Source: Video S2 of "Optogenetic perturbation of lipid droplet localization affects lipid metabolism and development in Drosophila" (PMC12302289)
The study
The authors build a light-controlled tool that links lipid droplets, the cell's fat stores, to microtubule motor proteins, and use it in cultured cells and in Drosophila to ask how droplet position relates to droplet function.

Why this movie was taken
It tests the dynein version of the tool in living COS-7 cells. Cells express PLIN2(1–191)-mCherry-CRY2, which labels the lipid droplet surface (red), and BICDN-EGFP-CIBN, a fragment of a dynein adaptor (green); yellow or orange means both signals overlap. CRY2 and CIBN are designed to bind each other under blue light and separate in the dark. Single confocal view with more than one cell in the field. Two cycles of 488 nm light: about 35 min light (a frame every 60 s), about 80 min dark (561 nm only, every 120 s, so green is not excited), then about 45 min light. The printed clock is hours:minutes and runs from 00:00 to 02:45; labels give cycle and light condition. Scale bar 10 µm.

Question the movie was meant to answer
Does the position of lipid droplets in the cell change across light and dark periods, and if so, how, and is the behaviour the same in both cycles?

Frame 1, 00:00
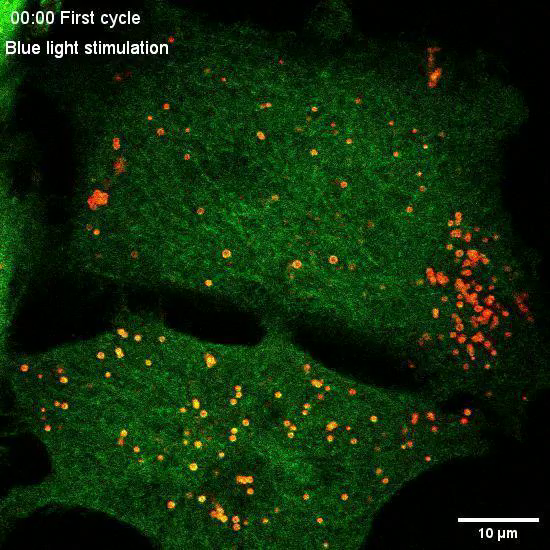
Each lipid droplet is a neutral-lipid core wrapped in a phospholipid monolayer, and the PLIN2 fragment anchors CRY2 in that surface, so the larger droplets appear as small rings. BICDN is the dynein-dynactin-binding part of an adaptor. In other work, such fragments activate dynein and carry whatever they are tethered to toward microtubule minus ends, which usually gather near the nucleus in COS-7 cells. Blue light should join CRY2 to CIBN and give droplets this motor link; darkness should let it dissolve. The experiment asks whether droplets then gather inward, whether they redistribute afterward, and whether this repeats.

At the start, the droplets are not centrally gathered. The lower cell holds them singly or in small groups throughout its cytoplasm, while the upper cell has scattered droplets plus a crowd near one margin and smaller clumps at its edges. Most adaptor is diffuse in the cytosol, yet many droplets in the lower cell already carry both signals. Binding probably began within seconds of exposure, although earlier light or dark binding could contribute. The crowded peripheral droplets are dominated by PLIN2 signal, perhaps because they have recruited less adaptor or carry more anchor. A single frame cannot show whether any droplet is moving.

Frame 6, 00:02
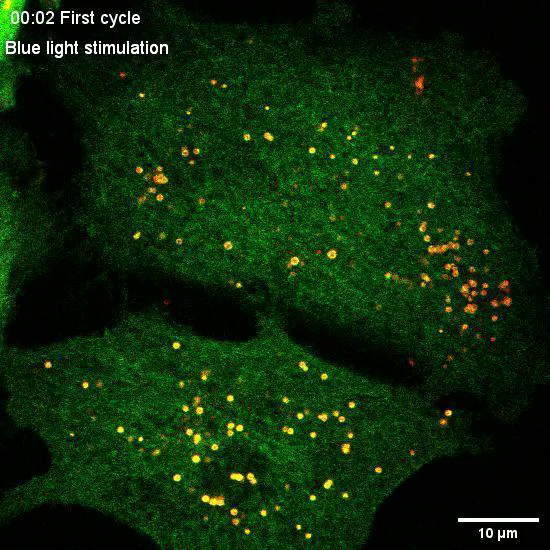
Droplets are gaining the dynein adaptor and beginning to move inward within two minutes of light. BICDN signal has strengthened relative to PLIN2 on droplets in both cells, as expected if light-activated CRY2 captures CIBN from the cytosol; some mCherry bleaching could add to the shift. The upper cell's peripheral crowd lags behind but now carries more adaptor, which favours slow or limited recruitment there over an inability to bind.

The lower cell has largely cleared droplets from its lateral edges, mostly within the first minute. In the upper cell, the compact clump at one edge has come apart, with droplets now several micrometres farther in, while the opposite crowd is thinning and sends droplets inward in short files. Those files suggest shared microtubule tracks, and such directed clearance fits dynein pulling better than diffusion. One-minute sampling is too coarse to track most individual droplets. A clump at the upper margin still shows little adaptor and has shifted only slightly, and neither cell has a single central cluster yet.

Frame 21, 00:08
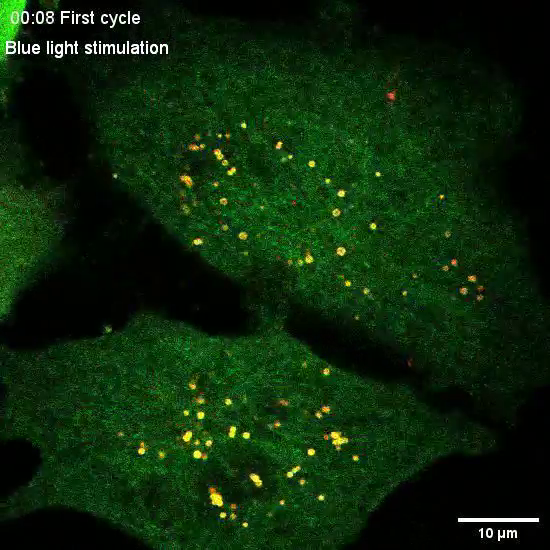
Dynein-linked droplets continue to leave the periphery, and inward transport is now giving way to local clustering. The upper cell's marginal crowd, several dozen droplets at 2 minutes, shrinks to fewer than ten, mostly by 6 minutes. The stragglers remain relatively rich in PLIN2 signal, supporting slow or limited adaptor loading as the reason they lag. The weakly loaded clump at the upper margin has also compacted and moved about 4 µm inward, so little visible adaptor does not mean no transport.

The lower cell loses its remaining lateral droplets, while inner ones gather into several bright clumps, some beside a dark region about 7 µm across. A whole nucleus should exclude the adaptor over well more than 10 µm, as in another cell of this study, so this plane probably passes beneath the nucleus and at most grazes its lower cap; a vacuole is also possible. Droplets probably meet on converging tracks and pile up; fusion is not resolved. Fewer are visible overall, so some have probably left this optical plane.

The upper cell also retracts its edge facing the neighbouring cell by about 6 µm, which could carry nearby droplets inward. The opposite margin empties without comparable retraction, so there dynein transport remains the better explanation.

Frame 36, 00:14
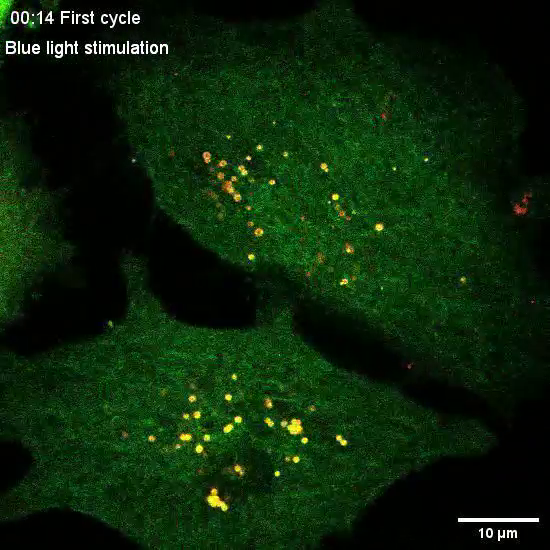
Dynein-linked droplets are still converging, but more slowly than in the first minutes, with transport now mainly merging local groups. In the lower cell, the group on one flank of the dark region travels about 5 µm inward. It stretches into a short row by 13 minutes, then gathers into a compact clump a minute later, as if droplets sharing a track reached the same stopping point. The clump on the region's far side tightens but barely moves, so it has probably reached the end of its usable tracks or become held there. Several gathering sites persist, suggesting that minus ends are not focused at one point, or that an obstacle blocks the way.

In the upper cell, the late-leaving marginal group dwindles from about seven droplets to one or two, and the weakly loaded clump creeps another 2–3 µm inward while fading. The droplets opposite also draw together and shift inward, but the nearby cell edge retracts several micrometres, so dynein cannot claim all of that shift. At the emptied far margin, a different PLIN2-rich, adaptor-poor clump arrives from outside the cell's edge from about 11 minutes, inside a thin, faint sheet that meets the margin. It is more likely debris or a fragment of another cell than cargo this cell failed to move.

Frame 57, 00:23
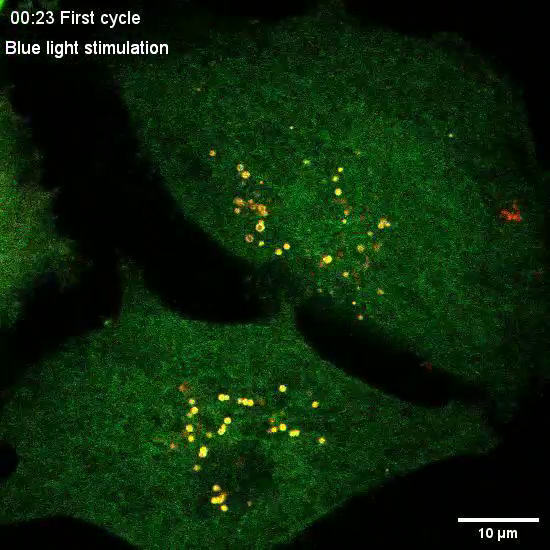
Dynein-linked droplets have largely finished clearing the periphery and now rearrange around the cell centres, with little further net inward movement. In the lower cell, the clump beside the dark region opens into a row by 17 minutes, then loosens into pairs and single droplets. It was therefore a temporary meeting of separate droplets, not a fused mass or the fixed stopping point I suggested. Adaptor remains bright on these droplets, so loss of the light-induced link is unlikely. They are probably moving along or switching microtubules, perhaps with opposing kinesin pulling some outward. The clump across the dark region persists, so holding differs locally.

In the upper cell, the group beside the retracting edge moves roughly 4–5 µm inward. The edge withdraws less, so dynein probably contributes, although cell-shape change helps. Two loose groups now flank a droplet-poor area. The weakly loaded clump from the upper margin fades out by about 16 minutes. The adaptor-poor clump that came from outside now sits within the far margin and has crept only about 1 µm inward while that margin spreads around it. Because of its outside origin, it says little about how strongly this cell's own droplets couple to dynein.

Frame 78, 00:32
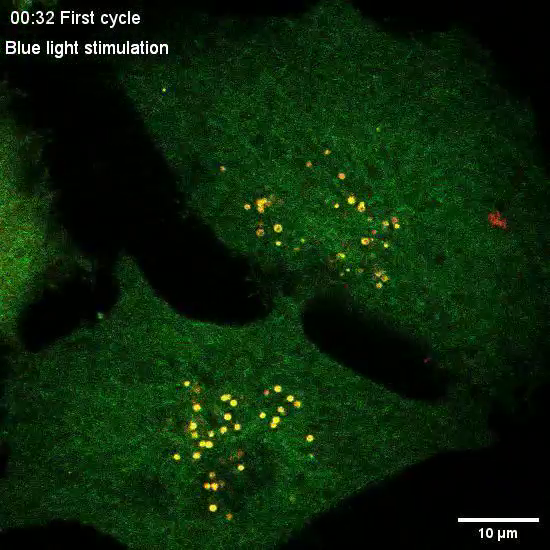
Dynein-linked droplets have reached a near steady state: they stay around the cell centres but keep changing places. In the lower cell, the right-hand group draws in by roughly 2 µm, while the clump across the dark region opens into a row and then into separate droplets. It too was a temporary gathering, so my suggestion that it was held at the end of its tracks looks wrong. Adaptor stays bright on these droplets, so they are probably still motor-linked, with minus-end pulling opposed by kinesin, crowding or track switching.

In the upper cell, the straggling droplets nearest the intercellular gap move about 3–4 µm inward by 27 minutes, and the group beside the retracting edge tightens into a small clump. Two groups remain, so convergence is still incomplete. The adaptor-poor clump at the far margin creeps about 2 µm inward, slowly and without jumps, while the margin above it advances outward by roughly 3–4 µm. Rearward actin flow behind an advancing edge could carry it this way and is probably a better explanation than dynein, although actin is not labelled here.

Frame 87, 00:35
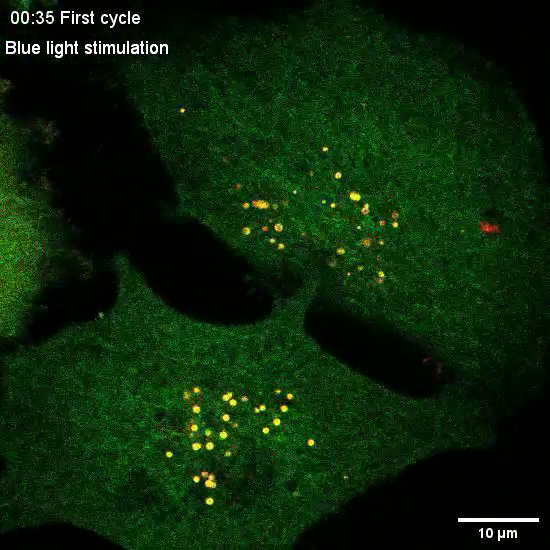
Dynein-linked droplets end the first light period near the steady state reached earlier: most stay around the cell centres and only trade places locally. In the lower cell, neighbours part or pair up over 1–2 µm with no net inward shift, and adaptor stays bright on them, so they have probably stalled with motors still attached rather than lost the link. Away from droplets, the faint adaptor signal forms fine streaks that point roughly toward the gathered droplets in both cells. These may be microtubules lightly decorated by adaptor, which would make the gathering zones points of track convergence, although cell shape alone could align them.

A few upper-cell stragglers are still being delivered. A small adaptor-bearing droplet near the edge facing the gap jumps about 3 µm inward within a minute, then halts. Another, closer to the central group, covers a similar distance, mostly between 33 and 34 minutes. Neither step is matched by edge retraction, so intermittent runs along microtubules are likely. The adaptor-poor clump creeps another 1–1.5 µm inward and compacts slightly, with no such jump, as expected if slow actin flow rather than a motor carries it.

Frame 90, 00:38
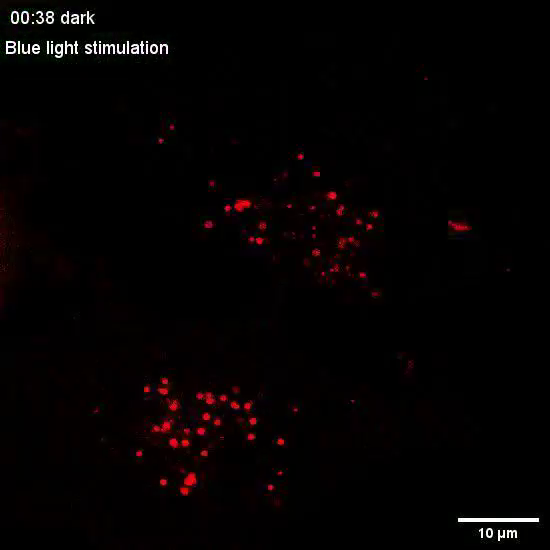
The cells enter darkness with their lipid droplets still gathered around the cell centres, so the inward pattern does not collapse within the first three minutes or so. Both cells' droplets and the material in the gap shift together by about 3 µm, which is movement of the field rather than transport. Once that is discounted, most droplets keep their neighbours or move by only 1 µm or so. One droplet on the gap side of the upper cell probably steps 1–2 µm outward, too little to mark a reversal.

BICDN is no longer excited, so its disappearance says nothing about release. The printed 'Blue light stimulation' line persists beneath the word 'dark', but the absent BICDN signal suggests it is only a leftover caption. In other cells, CRY2 and CIBN separate over about 5 minutes once blue light stops (PMC5309899), so many dynein links may persist. Even released droplets would have to wait for kinesin or slow diffusion to spread them. A few faint outlying droplets appear, but a focus change or display without the adaptor signal could reveal them. The adaptor-poor clump elongates slightly without clear net travel.

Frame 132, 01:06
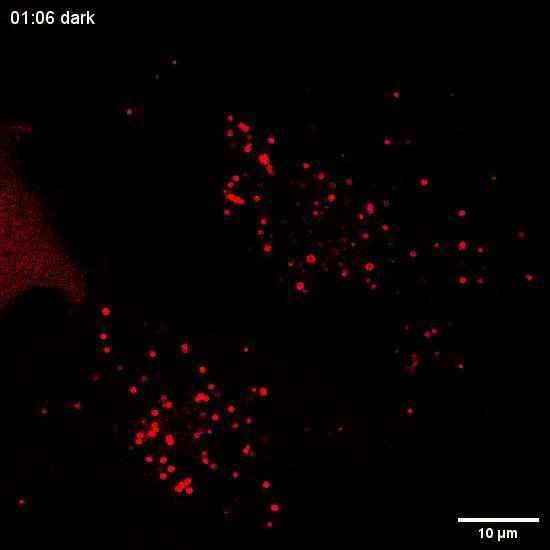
In darkness, the lipid droplets reverse course and spread back into the periphery, as expected if CRY2 lets go of CIBN and the dynein link dissolves. A few lie in outlying cytoplasm by 00:40, and more reach it by 00:46. In the lower cell most of the spread comes between then and about 00:58; in the upper cell it builds more gradually and is still growing at 01:06. This lag of roughly 5–10 minutes after the last lit frame fits CRY2–CIBN separation over about 5 minutes in other cells (PMC5309899) followed by transport time, although BICDN release itself is unseen.

From the lower cell's cluster, droplets head toward the neighbouring cell in a loose file that extends about 10 µm beyond it by 01:06. Such files and distances favour kinesin transport along shared microtubules over diffusion. In the upper cell, droplets reoccupy the far margin, while those facing the gap spread into an arc. The adaptor-poor clump shrinks and fades between 00:46 and about 00:54; at least one droplet parts from its side, but loss of focus is possible too.

Many droplets stay central, so release restores mixed motor traffic rather than driving every droplet outward. The neighbouring cell with diffuse PLIN2 signal, already present in the light, spreads several micrometres farther into the gap.

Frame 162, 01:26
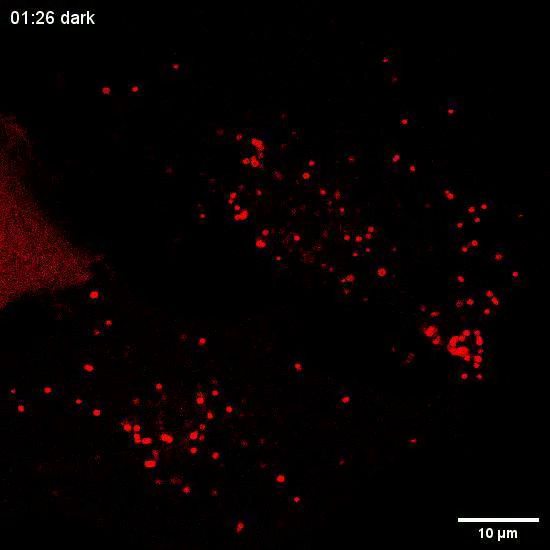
Without light-driven dynein coupling, lipid droplets keep moving outward and now crowd at one peripheral site. Near the upper cell's far margin, about five droplets grow to more than twenty. They accumulate from about 01:12, and after 01:18 the group brightens and packs into a clump with a ring-like arrangement, while the cell's centre loses several large droplets. The upper cell's overall spread also keeps increasing, so dispersal there is a slow build-up rather than one early burst.

Kinesin probably delivers droplets there along microtubules whose plus ends converge, and crowding or tethering then holds them. In other cells, droplet dispersal needs intact microtubules, and more than one kinesin has been implicated (PMC4446796). Entry from another focal plane could add to the count. The upper cell also began with a marginal crowd, so this clump probably reflects its native droplet organisation rather than residual dynein pulling.

The lower cell's cluster thins more gradually, with droplets reaching its outer cytoplasm on both sides. Both cells still keep central droplets, consistent with bidirectional traffic. Adaptor release remains inferred.

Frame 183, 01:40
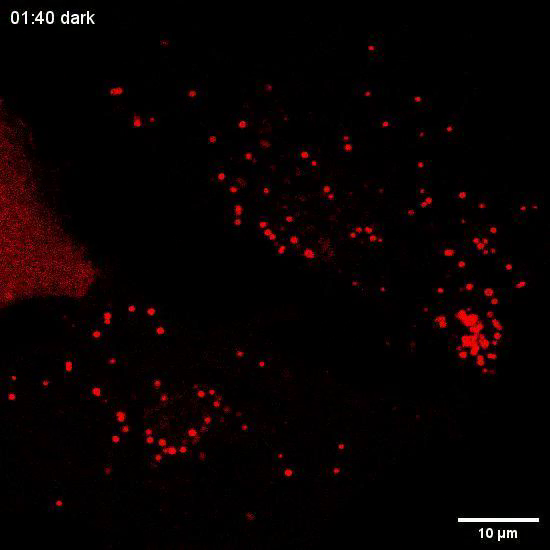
Lipid droplets continue to disperse in the dark, but the two cells now look close to a balance between outward delivery and local exchange. In the upper cell, the compact groups facing the gap come apart, mostly by 01:34, leaving separate droplets, and a few more appear in the cytoplasm beyond them. Contacts made during dynein pulling therefore remain reversible, with no sign that droplets fused.

The far-margin clump opens at 01:28, takes in the neighbouring inner group, and repacks by about 01:34. Some of its growth is thus local merging rather than long-range kinesin delivery, and its ring-like form was only a passing arrangement. Its growth then levels off, while it persists as other groups loosen, which suggests a local trap, perhaps converging microtubule ends or droplet tethering.

In the lower cell, several droplets gather in an arc near the gap, mostly between 01:30 and 01:36. Those remaining centrally border a droplet-poor area a few micrometres wide, consistent with mixed motor traffic rather than wholesale export.

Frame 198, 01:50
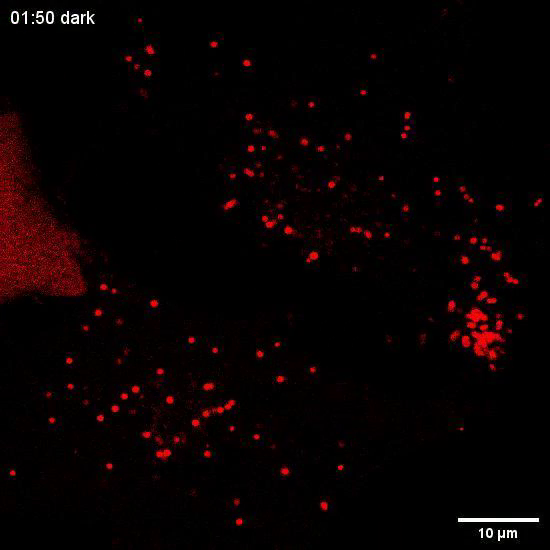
Lipid droplets keep spreading in the dark, now mostly through the outer cytoplasm rather than into new clumps. The lower cell's central arc breaks up, mainly after 01:44, and droplets distribute more evenly on the gap side and toward the opposite margin. One droplet now sits within the former droplet-poor area, so that space is open to traffic. A row of four near the gap appears at 01:42 and has dispersed by 01:44, probably brief traffic along a shared microtubule.

In the upper cell, two outlying groups move about 3–5 µm farther out over several minutes. They advance slowly and roughly together while the gap-facing droplets stay put, so spreading of that margin may carry them, alongside any kinesin transport.

The far-margin clump persists but repeatedly loosens. By 01:48 it has opened into separate droplets, and by 01:50 it has partly repacked, which suggests weak local trapping rather than fusion.

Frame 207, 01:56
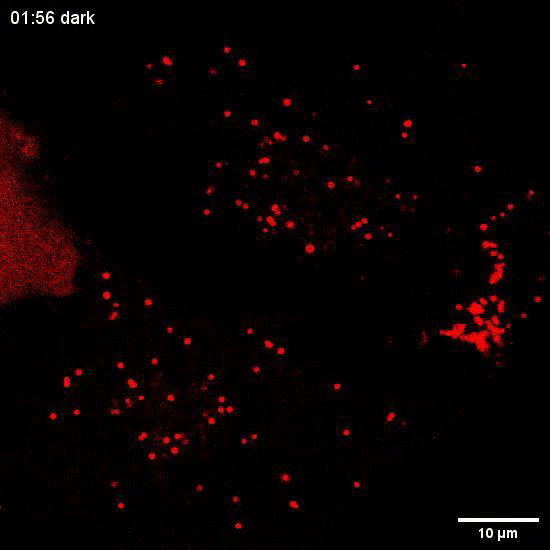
Dark-phase droplets keep trading places along the cell periphery, with little further net dispersal. The clearest change is at the upper cell's far margin, where loosely scattered droplets beside the persistent clump fall into a curved file about 10 µm long, mostly between 01:54 and 01:56. They have probably settled onto a shared microtubule bundle running along the margin, although a moving cell edge could also line them up. The clump meanwhile sends out a short inward-pointing arm, so droplets still shift within and around this trap.

The outlying group at the opposite margin drifts 2–3 µm back inward while droplets nearby move less. That weakens my suggestion that margin spreading carried it, and fits bidirectional motor traffic better. In the lower cell, a few droplets reach sparsely occupied outer cytoplasm toward the gap by 01:52 and remain in that region. Neither cell regathers its droplets centrally, so the second light period will begin from a broadly dispersed state.

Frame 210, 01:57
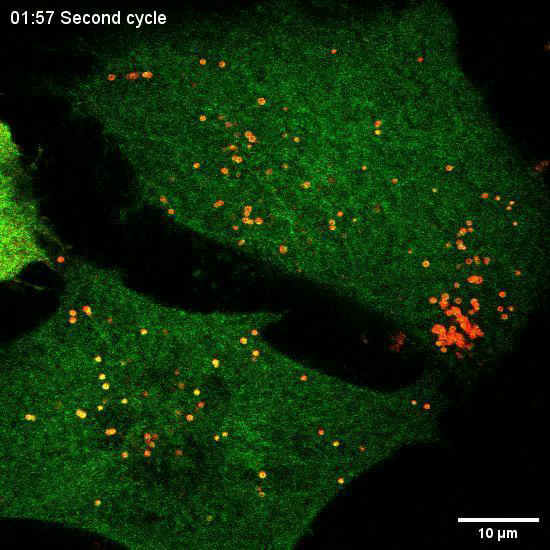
Blue light re-exposes, and is probably rebuilding, the dynein link, but transport has barely started. This is the first lit image of the cycle, so its counterpart is 00:00. BICDN coats most droplets about as strongly relative to PLIN2 as it did then, richly in the lower cell and less in the upper cell's crowded clump. In other cells CRY2 captures CIBN in under 10 seconds (PMC5309899), so this could be fast new binding, but links that survived the dark cannot be excluded.

The whole field shifts sideways by about 3 µm. Once that is discounted, most droplets keep their places. Some peripheral ones step 1–3 µm in mixed directions: in the upper cell one pair moves inward, while a nearby group falls into a row. The lateral edges are still occupied, as they were at 00:00 before transport took hold.

The curved file breaks into short groups. Now that adaptor reveals the cell edge, those droplets lie several micrometres inside it, so my idea that they followed a bundle along the margin looks weaker.

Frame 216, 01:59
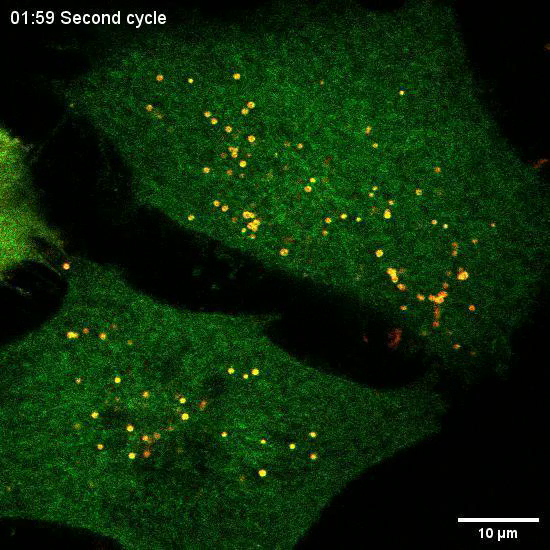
Dynein has now taken hold, and lipid droplets stream inward in both cells within two minutes of the renewed light. The upper cell's packed clump loads adaptor and opens into separate droplets by 01:58. By 01:59 about twenty remain, roughly half, many in branching files whose leaders advance roughly 4–5 µm per minute, too fast and too directed for diffusion. The files suggest converging microtubules, and the peripheral trap was weak enough for dynein to overcome. Some missing droplets have probably left the plane.

The row at the opposite margin also moves several micrometres inward, and the lower cell largely clears its lateral extensions. The cell edges barely move, so retraction cannot explain this.

Adaptor rose after light onset while the material in the gap stayed PLIN2-rich, favouring fresh CRY2–CIBN binding over bleaching or links surviving the dark. Counted from each period's first lit image, the upper crowd loads adaptor about as fast as in cycle one and clears somewhat faster, with about half left here against roughly 60% at 00:02. An adaptor-poor central group in the lower cell hardly moves.

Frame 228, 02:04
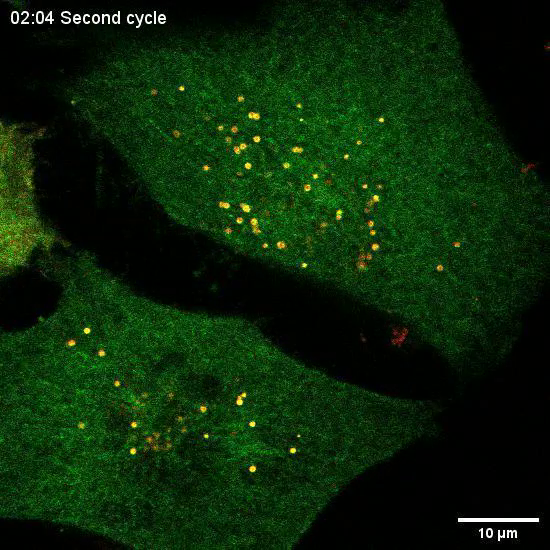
Dynein finishes clearing the upper cell's far margin, and delivery gives way to gathering farther in. The branching files pack into a clump and a few pairs by 02:00, barely advance until 02:02, then join more central droplets in a loose column about 10 µm long. Only a few stragglers remain outside it, so clearance is again ahead of cycle one. The column lies across the inward route, perhaps where tracks turn or an obstacle blocks passage. Its adaptor-poor end is blurred and may be leaving the focal plane.

Other droplets come in 2–4 µm, and four line up obliquely by 02:02, probably sharing a track. In the lower cell, a droplet beside the neighbouring cell travels about 8 µm inward, and those near the gap draw in 3–4 µm. Nearby edges move little. The adaptor-poor central group stays put, looser and fainter. Neither cell has one tight cluster, so convergence remains incomplete.

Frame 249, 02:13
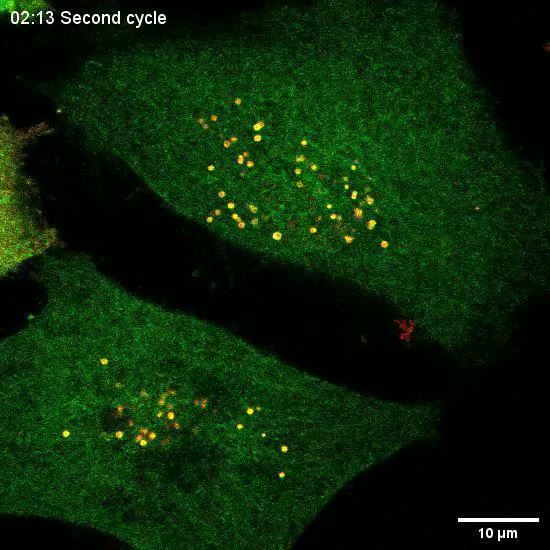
Dynein has almost finished clearing the upper cell's periphery, and its lipid droplets now exchange places within a broad central field. Apart from isolated stragglers, their overall spread shrinks from about 40 to just under 30 µm. The last straggler near the far margin lingers until 02:09 and has left that spot by 02:10, while those on the opposite side draw in a few micrometres with pauses. The column opens into separate, mostly adaptor-bearing droplets, so it was a temporary meeting, which weakens my idea of an obstacle there.

In the lower cell, the adaptor-poor central group fills out with brighter droplets, mainly from 02:08. Delivery, later adaptor loading or a focal shift could each explain this. Three droplets near the neighbouring cell draw together and only one bright spot remains by 02:08; tight packing or loss from the plane is as likely as fusion. One well-loaded lateral droplet drifts about 2 µm outward, and those on the other flank mostly stall. Dynein coupling therefore biases transport inward, probably against kinesin, without forcing one tight cluster.

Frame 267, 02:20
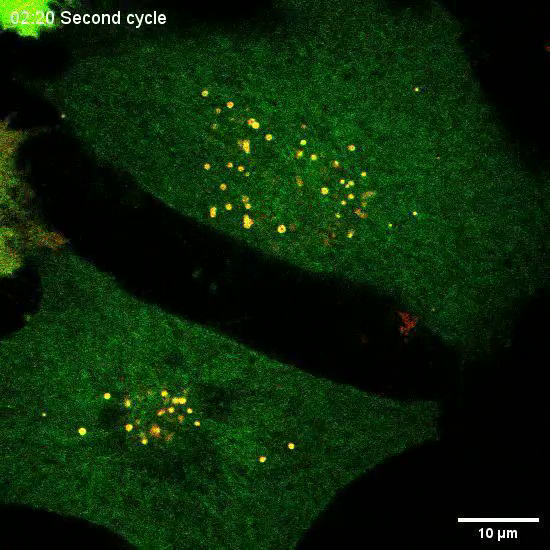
Dynein still brings in late droplets, but most now trade places near the cell centres, roughly the state reached 23 minutes into cycle one. In the lower cell, a well-loaded droplet between the cluster and the neighbouring cell waits until 02:14, travels about 4 µm inward by 02:17, then halts. One on the far flank holds still until 02:19 before moving about 2.5 µm inward. The lateral droplet that probably drifted outward earlier creeps back 2 µm. Waiting and running at constant illumination suggests that local motor or track engagement, rather than CRY2 activation, now limits delivery.

The lower cell's central group becomes more compact and its adaptor signal clearer, although a focal shift could contribute.

In the upper cell, overall spread no longer shrinks. Small adaptor-bearing droplets appear near the periphery from about 02:18 and seem to approach by 3–4 µm, so clearance was less complete than I implied. They may be newly in focus. Meanwhile, droplets on the opposite side sit slightly farther out, consistent with continuing outward pulls.

